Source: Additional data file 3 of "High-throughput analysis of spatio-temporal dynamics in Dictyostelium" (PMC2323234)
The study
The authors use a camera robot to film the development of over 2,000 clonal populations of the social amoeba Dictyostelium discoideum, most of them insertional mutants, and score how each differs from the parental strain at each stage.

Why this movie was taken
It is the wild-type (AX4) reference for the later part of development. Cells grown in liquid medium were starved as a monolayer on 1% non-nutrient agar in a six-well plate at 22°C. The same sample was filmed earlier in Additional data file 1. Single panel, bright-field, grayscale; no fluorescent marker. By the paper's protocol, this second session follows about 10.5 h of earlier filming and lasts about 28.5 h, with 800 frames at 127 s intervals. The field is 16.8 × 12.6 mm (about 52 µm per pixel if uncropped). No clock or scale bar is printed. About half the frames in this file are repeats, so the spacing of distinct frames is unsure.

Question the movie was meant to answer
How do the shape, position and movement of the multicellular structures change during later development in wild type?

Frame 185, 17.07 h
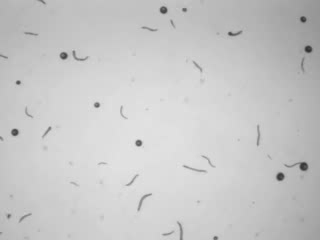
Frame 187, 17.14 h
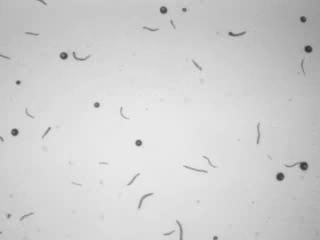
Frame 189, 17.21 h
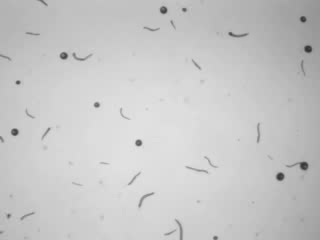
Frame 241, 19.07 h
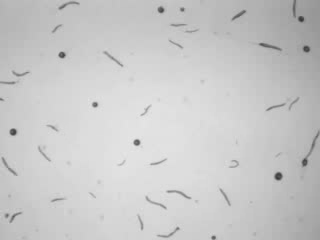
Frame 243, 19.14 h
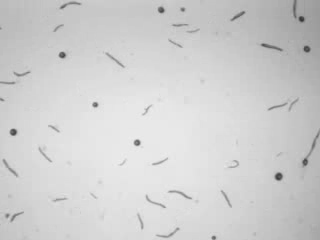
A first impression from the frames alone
Long-inert mounds often mobilize soon after a slug touches or passes them. The large right-hand mound is touched at 17.07 h and extends a rod from 17.50 h. Its leftover bulb is passed by a long slug at about 22.7–24.5 h, becomes pointed at 24.5–25.1 h and is a slug by about 27.6 h. The left-centre mound meets slugs at about 21.9–23.5 h, then narrows. Slugs lie close to the left-edge mound by about 26 h, before it stretches. The central mound has a slug alongside at 28–29 h, then elongates. Contact might deliver a tip, cAMP signalling or a mechanical trigger (inference). The pattern is not universal: the upper-left mound was passed at 16.5 h and stayed for hours, and the large lower-right mound pointed before contact. Rising slug density could also make the pairing accidental.

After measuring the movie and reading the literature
Touching slugs may set waiting mounds moving
In one film of a social amoeba, five of eight touches by a crawling slug were soon followed by the touched cell mound (or leftover bulb) moving off, but ten of fifteen such bodies left without being touched, and whether touch is the cause is untested.

Two decisive tests could not be run: there is no replicate well, and nobody placed a slug, tip or bead against a mound. What follows is timing in one well.

Most small wild-type mounds become slugs early, while some, mostly larger, wait for hours as slugs roam around them. The first reader proposed that a slug touching or passing a waiting mound often wakes it. I followed 15 waiting bodies, two of them leftover bulbs.

Ten of the fifteen left with no touch shortly before. Seen from above they mostly narrowed slowly, then fell or stretched into a slug, as a rising first finger would look end-on (inference). Two of the reader's cases, left-centre and left-edge, belong here: slugs passed but no touch was found. Near passes showed no excess, 2 against 2.2 expected.

Touch is different. Of eight touches, five were followed by movement. At the right-hand mound a slug ran in at frame 185 and some 20-25 minutes later a rod emerged on the far side. At first this is partly the slug coming through, but the rod grew to about two and a half times the slug's projected area while the mound shrank to a bulb. A small left mound was carried off likewise. The central mound, a top-right mound and the bulb formed separate slugs while the visitor went on. Three touches had no prompt result; one slug wrapped halfway round a mound that waited hours more.

Is it chance? Compared with mounds waiting at the same moment, touch preceded departure in 5 against 1.5 expected, p = 0.005. Counting forward from all eight touches, 3 departures came within 20 frames against 0.3 expected, and 5 within 64 against 2.0; but at 40 frames it was 3 against 1.65, p = 0.13. Shifting touches in time gave p = 0.03 for a short window and nothing for long ones. Without the bodies the reader named it is 2 against 0.9, p = 0.23. Touched mounds looked broad at departure, but no broader than others waiting then, so they were neither precocious in shape nor visibly about to leave.

The best reading is that contact can, but need not, release a waiting mound. Fusion, tip signalling and mechanical push are all untested. Mutant mounds that collide and fuse are known, and the tip as organiser is classical, cited in PMC3488011. The source paper does not discuss slug-mound contact. Release of wild-type mounds by a touching slug was not found in the open papers searched.

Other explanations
1) Coincidence in a crowded field. For: 10 of 15 leave untouched; null long-window time shifts; p = 0.13 at 40 frames; p = 0.23 without the reader's bodies. Against: same-time comparisons hold slug density fixed, 5 against 1.53 and 3 against 0.3. About 30%.
2) Slugs act from a distance (cAMP, ammonia). Against: near passes 2 against 2.2. About 5%; the sample is small.
3) Mounds about to leave attract slugs. For: direct approach in K and C, and K already narrow at 0.39. Against: I, L and C showed no advanced narrowing, and slugs also reached A, E and C hours early. About 15%, may coexist.
4) In L the slug only passes over the mound. True of the first frames (197-201), but rod area is about 2.5 times the slug's and the mound falls to a 46-48 px bulb. About 10% as the whole account of L.
5) Mechanical push rather than tip signal. Not separable here; E was half wrapped with no prompt effect.

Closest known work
Nearest opened: PMC3783435 (opened): motile dhkD-null mounds collide and about half the collisions fuse; wild-type mounds are called non-motile. Same: contact and fusion between multicellular bodies. Differs: mutant mounds. Left as new: wild-type, undisturbed mounds leaving soon after a slug touches them, sometimes as a separate slug.
PMC3488011 (opened): work on the tip as organising centre; its list cites Rubin and Robertson 1975 ('The tip of Dictyostelium discoideum pseudoplasmodium as an organizer') and Raper 1940. Those originals were not read; that grafted tips capture other cell masses is recalled knowledge. Differs: grafts, not spontaneous contact.
PMC6478855 (opened): cAMP waves start in the slug tip; competing centres in regenerating slugs fuse. A possible agent, no mound contact.
PMC12711200 (opened): adgf mound arrest reversed by ammonia; an outside cue releases mounds, but a gas and a mutant.
PMC7213982, PMC4627915: abstracts only; tail-following cells and competition in slugs.

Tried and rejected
Random-position shuffle with fixed radius: mostly null (p = 0.04-0.81), but it missed the touch on L and flagged B from its own growth. Automatic test with measured radius gave 7 against 2.3, p = 0.004, but D and F were false touches, so hand-checked touches replaced it. The claim that touched mounds were unusually broad was dropped: it does not hold at matched times. H and J rejected as touch cases. Distance effect tested, not found. Drift and repeated frames do not explain the events.

